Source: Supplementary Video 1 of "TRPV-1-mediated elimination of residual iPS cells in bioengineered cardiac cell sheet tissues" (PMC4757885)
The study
The authors work with human induced pluripotent stem (iPS) cells and with cardiomyocytes and fibroblasts derived from them, which are used to build cardiac cell sheets. They test how culture at 42 °C, and chemical agonists of the heat-sensitive ion channel TRPV-1, affect each cell type.

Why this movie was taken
It is the 37 °C, day 1 condition in a set of four movies comparing iPS cell-derived cardiomyocytes kept at 37 °C or 42 °C for 1 or 2 days. It is a single panel of living cells in a culture dish, seen by transmitted light (it looks like phase contrast; the caption does not say), with no fluorescent marker. Original magnification ×10. No scale bar, clock or label is printed, and the frame interval is not stated; about half of the frames are repeats. The matching experiment in the paper used puromycin-purified cardiomyocytes, but the caption does not say whether these cells were purified. The identification rests on the file's caption and order.

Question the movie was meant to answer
What do the cells look like after 1 day at 37 °C, and what movement, if any, do they show, where and with what timing?

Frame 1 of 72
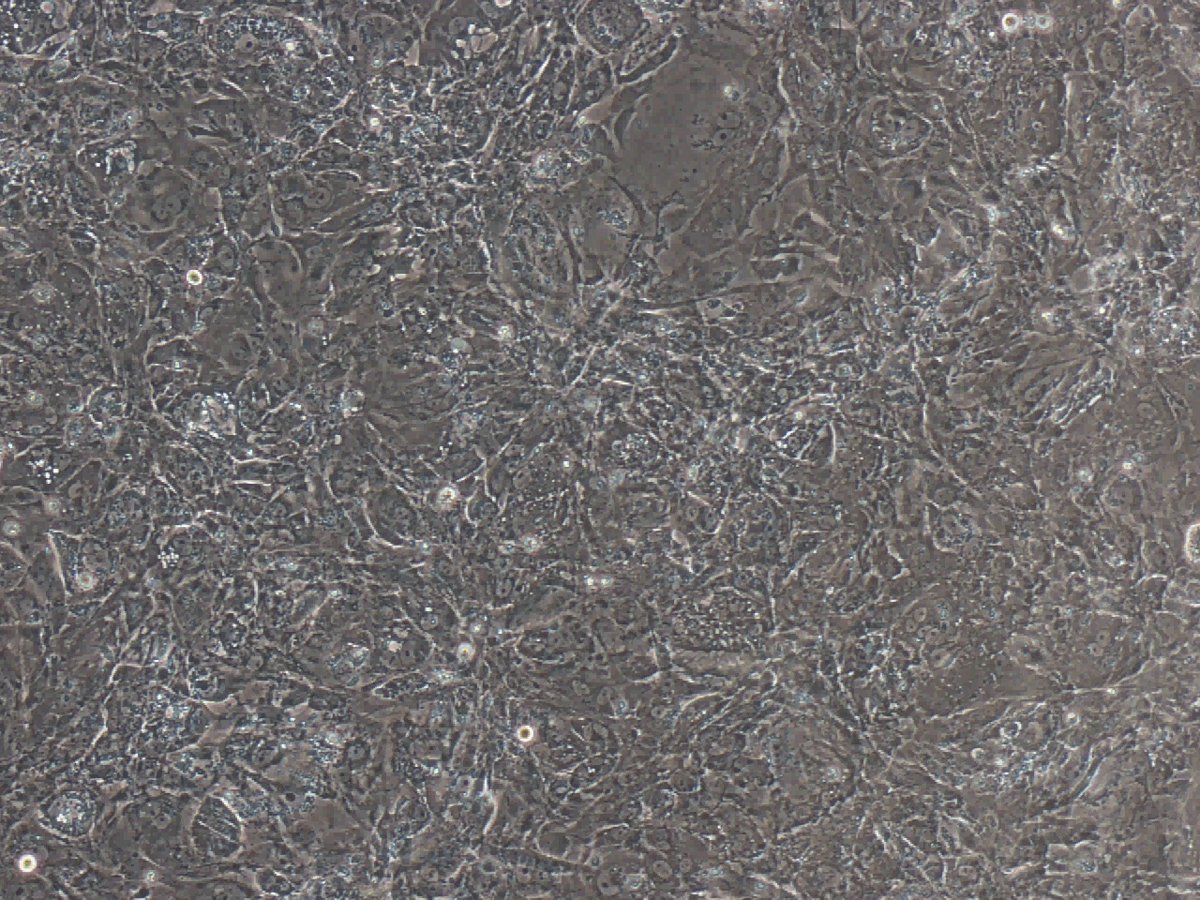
Human iPS cell-derived cardiomyocytes form a contractile sheet here. In such cells generally, a spontaneous action potential admits calcium through L-type channels, more calcium is released from the sarcoplasmic reticulum, and myofibrils shorten. Gap junctions pass the depolarisation on, so a well-connected layer tends to beat together, while poor coupling leaves separate beating patches. The study asks whether 42 °C or TRPV-1 agonists harm or spare each cell type; this dish, at 37 °C for one day, is the baseline for cardiomyocyte survival and contraction.

The layer is nearly confluent and most cells look well attached, with phase-bright borders outlining tightly packed neighbours. Crowded, granular cells lie among broad, thin ones whose round nuclei and dark nucleoli are easy to see. One especially smooth area is probably a very spread cell or a thin part of the sheet. This mixture could reflect uneven cardiomyocyte spreading or some non-cardiomyocytes; shape alone cannot decide, and sarcomeres are not resolved. Clusters of bright droplets inside some cells may be lipid or vacuoles. A few round, refractile bodies are probably dead or loosely attached cells, too few to suggest widespread death. One still frame cannot show whether the sheet is beating, so later frames must reveal that.

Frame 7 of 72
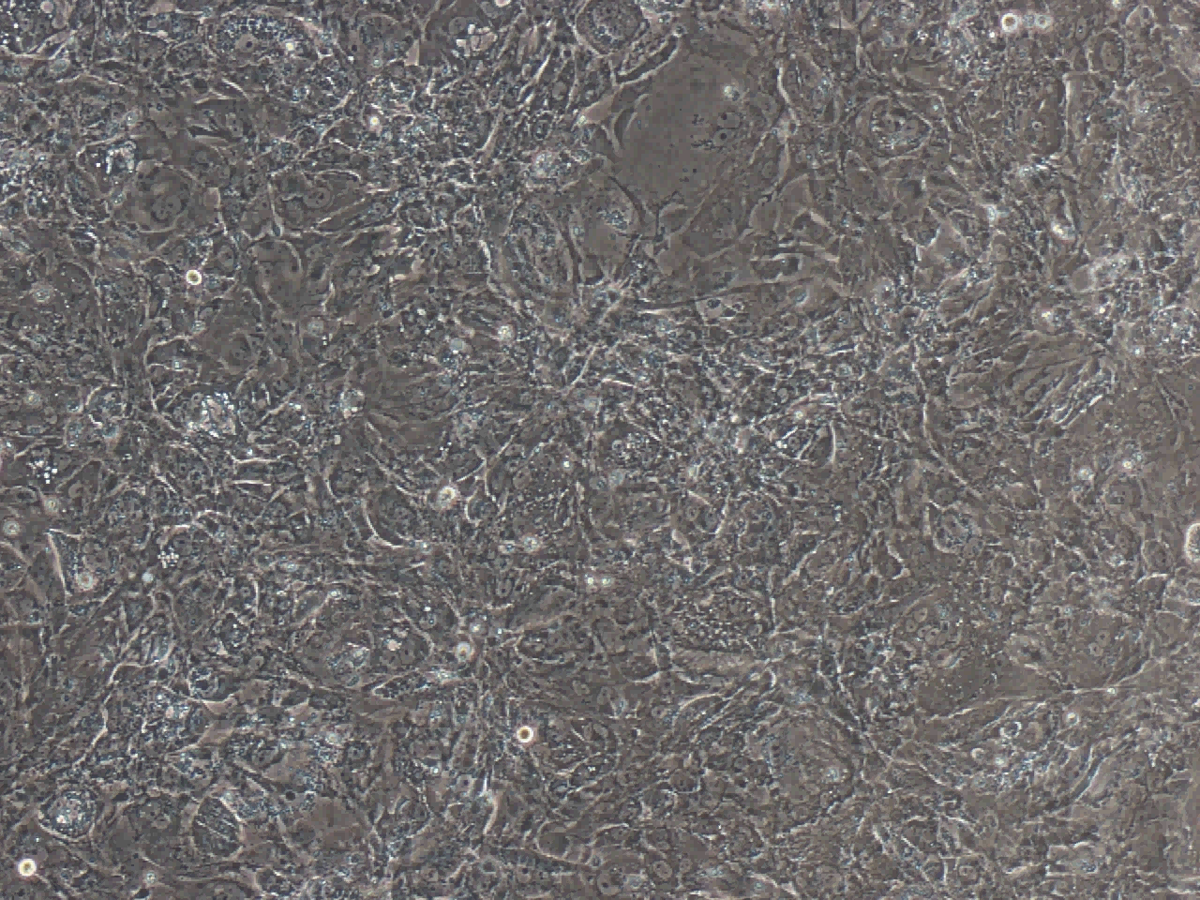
The cardiomyocytes begin a contraction, and it starts across the layer at once. The sheet is still through frame 6; then, within one frame, many separate granular patches shift, while the broad, smooth area and its nuclei do not move. Neighbouring patches move in different directions, several of them inward toward a local centre, as expected when groups of cells shorten and tug on the cells between them. Drift of the dish would carry everything the same way. The largest single shift belongs to the refractile body beside the droplet-rich cell at the edge of the view, which is carried outward.

Patches far apart move in the same frame, so the cells are probably electrically coupled, with action potentials passing through gap junctions and calcium rising almost together in them. Voltage and calcium are not seen here, and the return that would complete a beat is still to come. No cell rounds up or detaches under this pull.

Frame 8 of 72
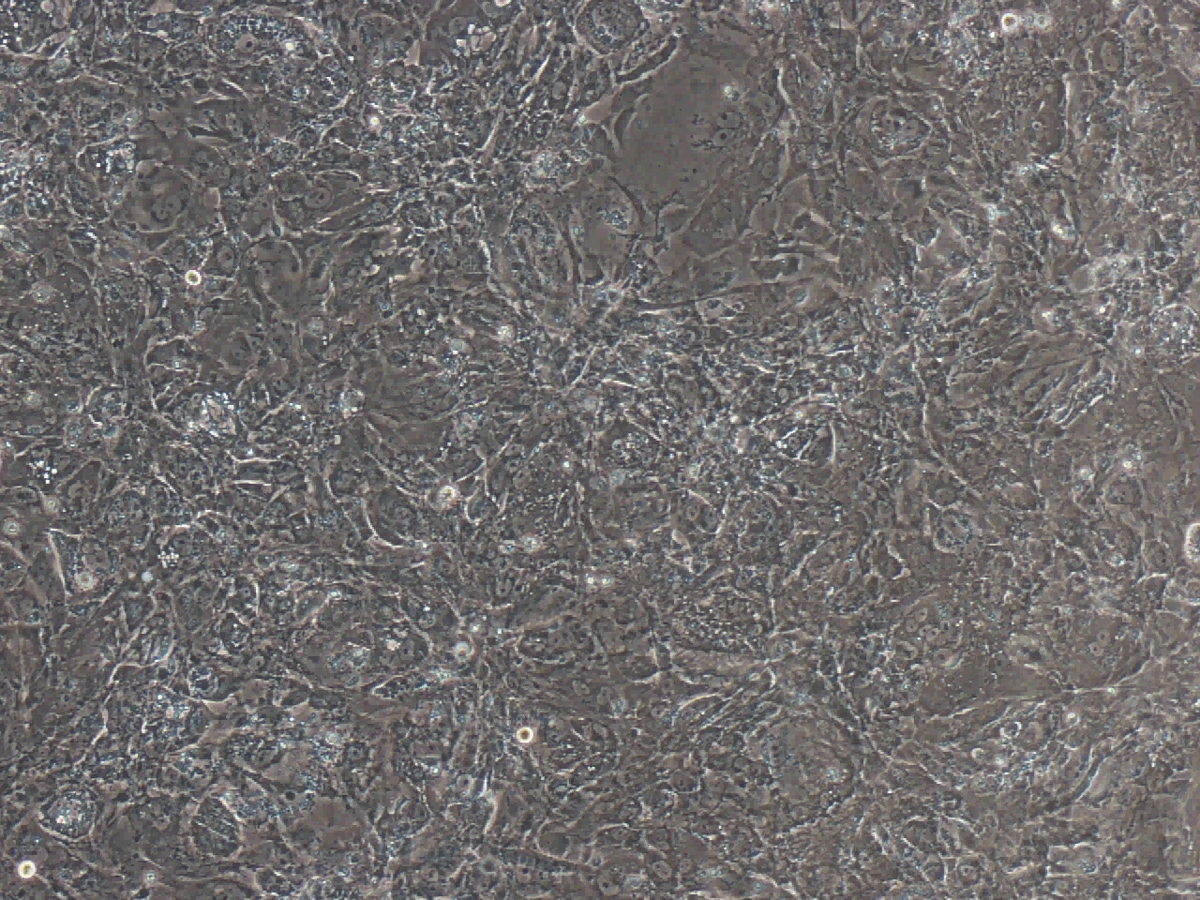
The contraction deepens to its peak across the layer. The patches that began to move in the last frame go further in the same directions, so that about half of the layer is now displaced, mostly by up to about a tenth of a nuclear width. Granular cells in the centre draw together, other groups toward the edges of the view draw toward their own centres, and the refractile body beside the droplet-rich cell has been carried about a third of its own width outward. The pattern of many small inward pulls suggests several contractile groups working in parallel, each stretching the cells between it and the next.

The broad, smooth area and a few other spread cells stay put, so they are probably passive or firmly anchored. In the moving cells cytosolic calcium is probably near its highest and cross-bridges are holding tension, although neither is imaged. Contacts between moving and still cells hold.

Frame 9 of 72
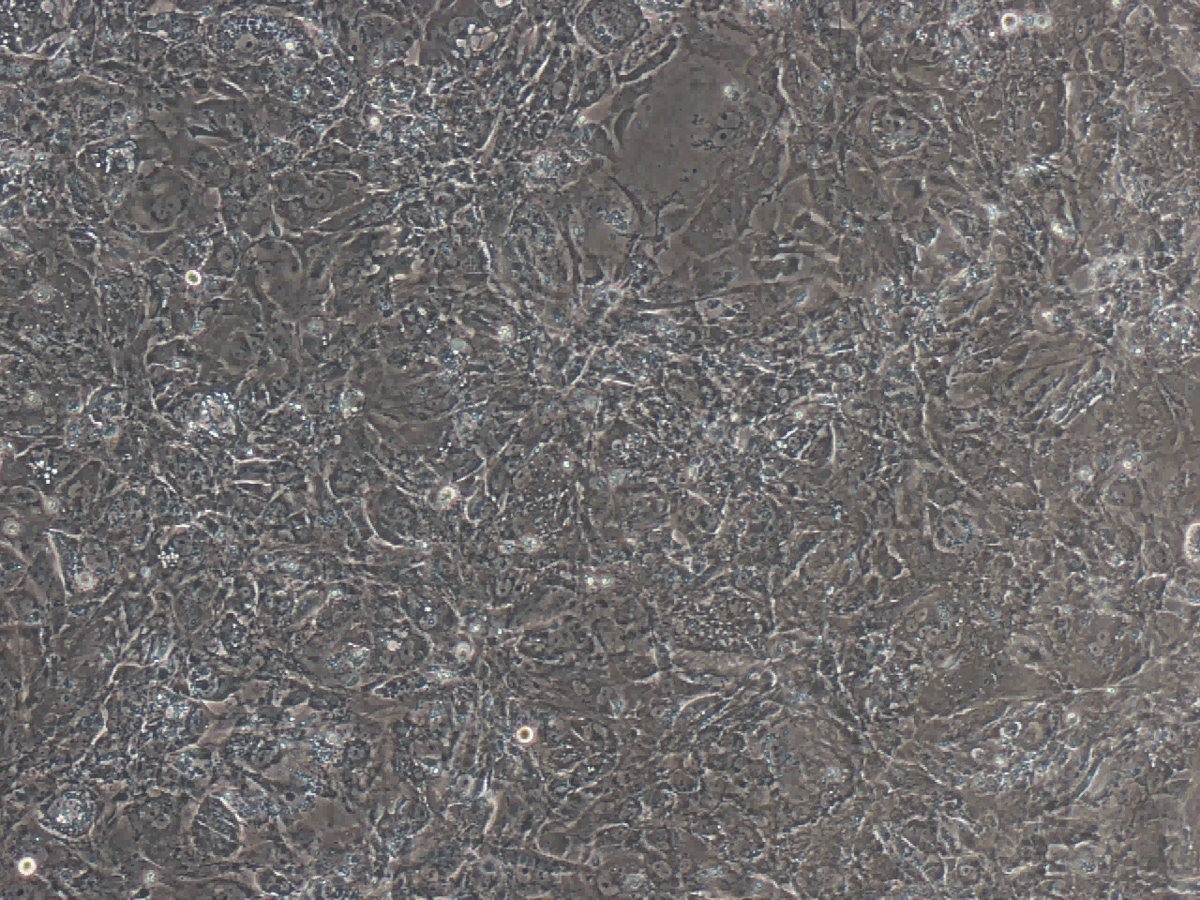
The sheet starts to relax. The same patches that shortened now move back together, and in this single step they lose about 40% of their peak displacement. The refractile body beside the droplet-rich cell travels most of the way home, and the central granular cells spread apart again. This reversal confirms a beat, since a contraction that lets go along its own path is what cardiomyocytes produce and a slow rearrangement of the layer would not.

Relaxation in such cells generally follows calcium removal by SERCA and the sodium-calcium exchanger, after which cross-bridges detach and the elastic pull of stretched neighbours restores cell length. The patches in every part of the view recover by similar amounts, so the release is nearly as well synchronised as the pull. The broad, smooth area remains still, and no contact gives way.

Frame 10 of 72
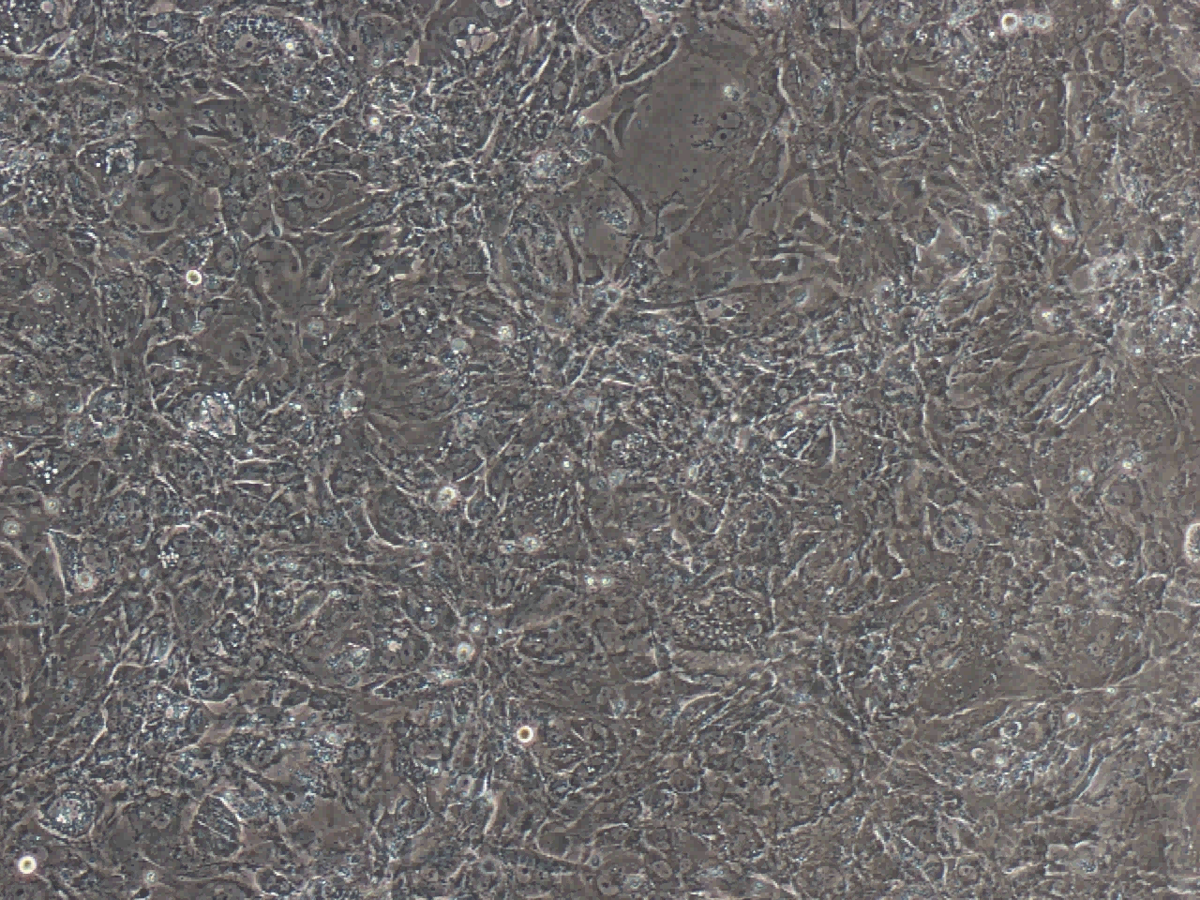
The layer keeps relaxing, but less quickly. The contracting patches move further toward their resting positions and retain roughly a third of their peak displacement. The central granular cells, the shifted refractile bodies and the edge patch all take part, and none of them starts a new pull. The broad, smooth area and its nuclei remain where they were.

The slowing recoil is what would be expected as calcium falls and fewer cross-bridges remain attached: the stretched neighbours then have less tension to work against and less distance to recover. The cells probably remain partly activated, although calcium is not seen. Regions far apart are still at a similar stage of recovery, so the layer behaves as a coupled set of contractile groups and not as independent cells. Contacts and attachment are unchanged.

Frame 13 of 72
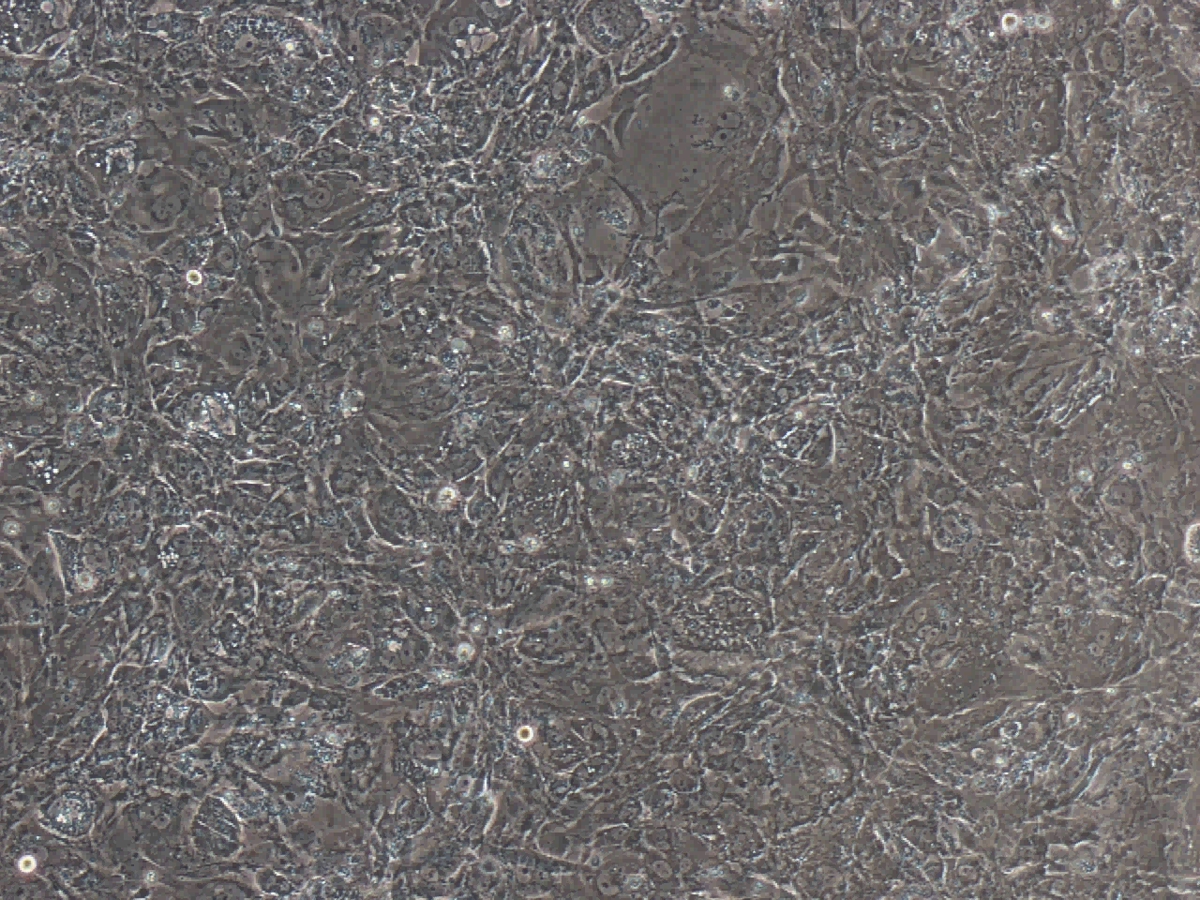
The cardiomyocytes come to the end of their relaxation. Over these three steps the contracted patches settle back until only about 15% of their peak displacement is left, and movement nearly stops. The refractile body beside the droplet-rich cell has returned almost to its starting place, and the central granular cells have recovered most of their spacing. A small remainder may be lingering tension, though video compression could also leave such a residue.

The whole beat therefore has a fast pull of about two frames and a return that is quick at first and then tapers. That asymmetry is typical of cardiac muscle, where calcium arrives in a burst and is pumped away more gradually. The layer is probably entering its rest between action potentials. The non-moving cells have stayed passive throughout the beat, and none of the contacts around them has opened.

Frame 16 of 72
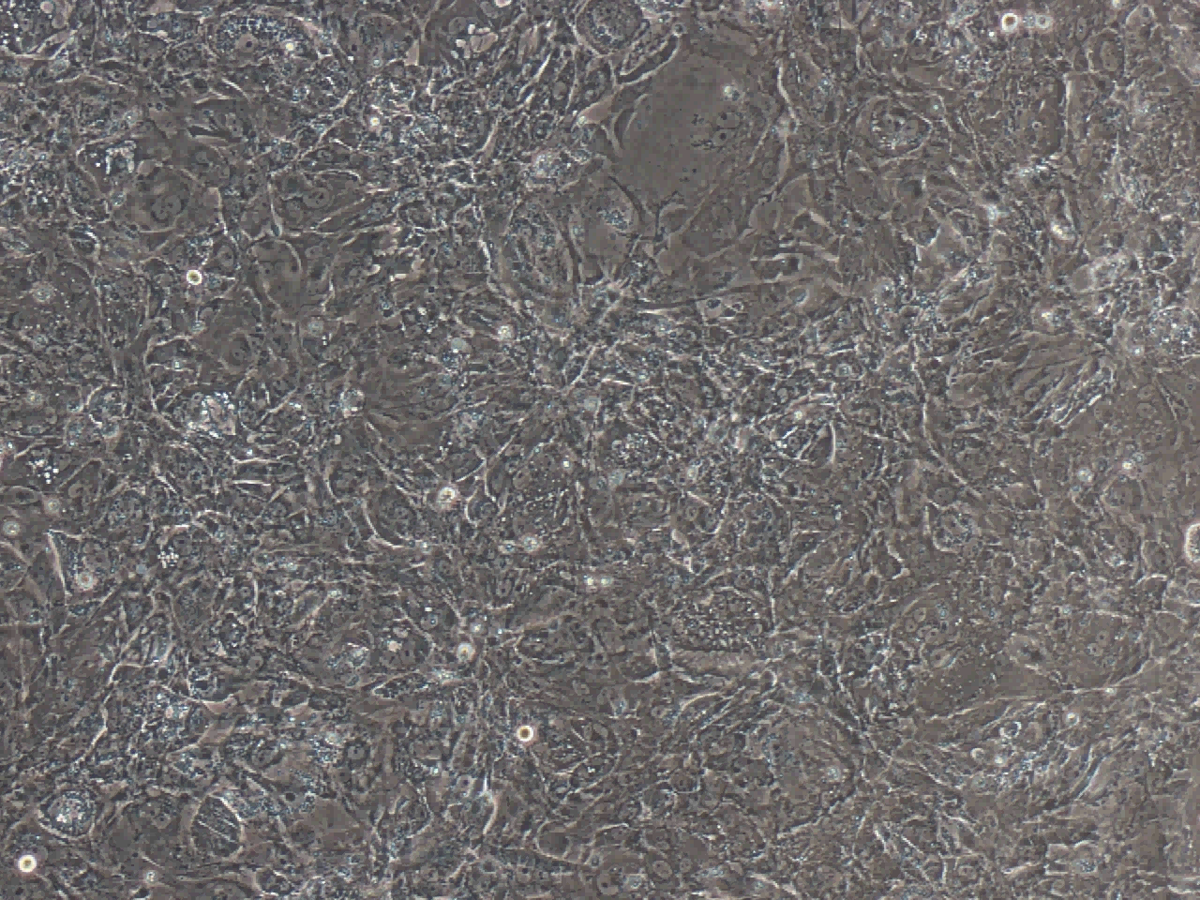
The sheet is at rest again, and its cells lie where they lay before the beat. The residual displacement disappears by this frame, and the refractile bodies, droplet clusters and cell borders return to their starting spacing, apart from a very small uniform shift of the whole image. So the contraction was fully reversible: cells shortened, pulled on their neighbours and were drawn back without sliding over the dish.

This is the mechanical diastole of the layer. Cytosolic calcium is probably low, the myofibrils disengaged, and the pacing cells drifting toward their next threshold, none of which is visible directly. One beat cannot yet show whether the rhythm is regular, and with an unknown frame interval its length cannot be given in seconds. Attachment is unchanged and no cell newly rounds up.

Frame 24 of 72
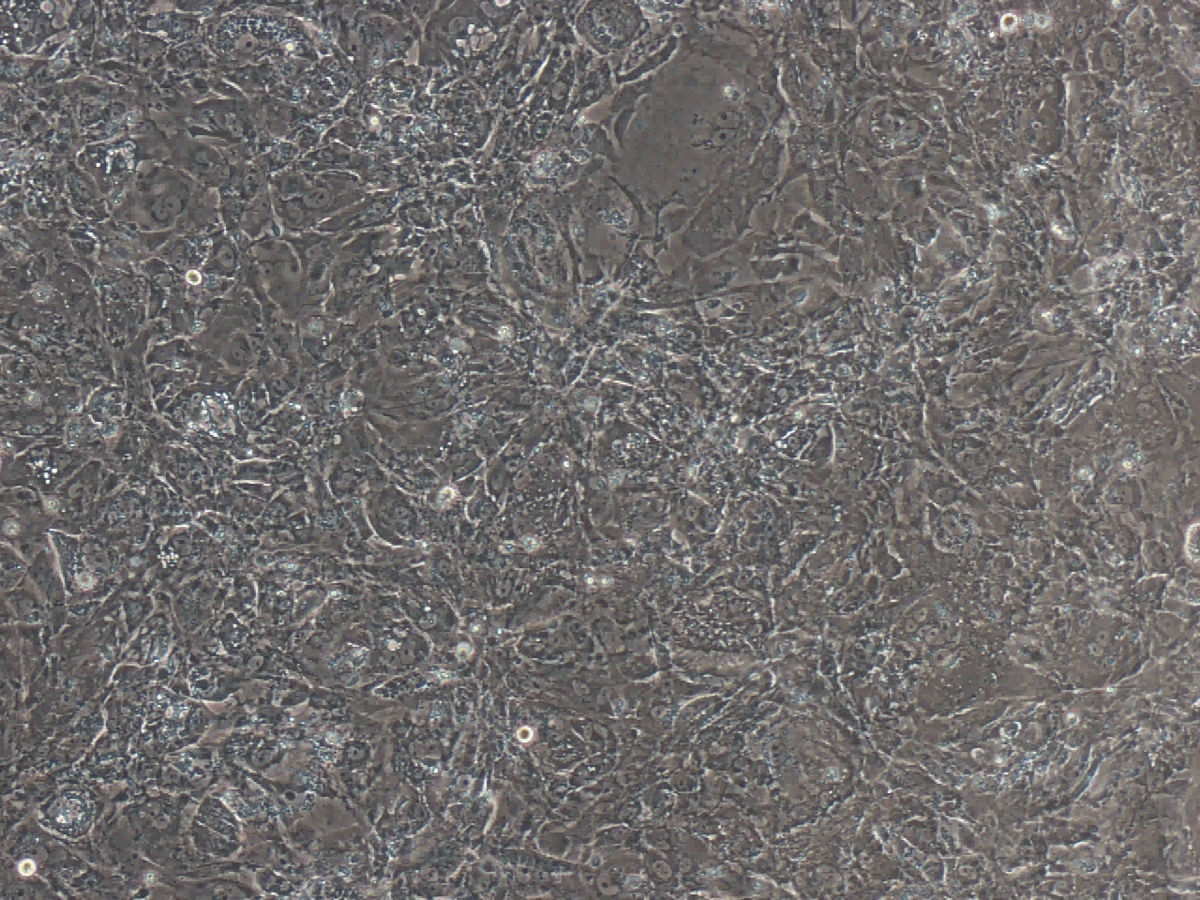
The layer beats a second time. It stays at rest through frame 23, and then, within one frame, the same patches contract together, reaching about two thirds of the displacement they go on to hold. The central granular cells draw inward, groups elsewhere pull toward their own centres, and the refractile body beside the droplet-rich cell is again carried outward. The broad, smooth area is again spared.

The onset comes 17 frames after the first. The same cells pulling in the same directions shows that the contractile groups are fixed parts of the sheet, set by where the cardiomyocytes and their myofibrils lie. Separate patches start in the same frame, so excitation probably reaches them through gap junctions too fast for this frame rate to follow. In sheets of such cells, an excitation crossing the layer can likewise evoke contraction at several sites and give a synchronous movement [PMC7511828]. No cells detach.

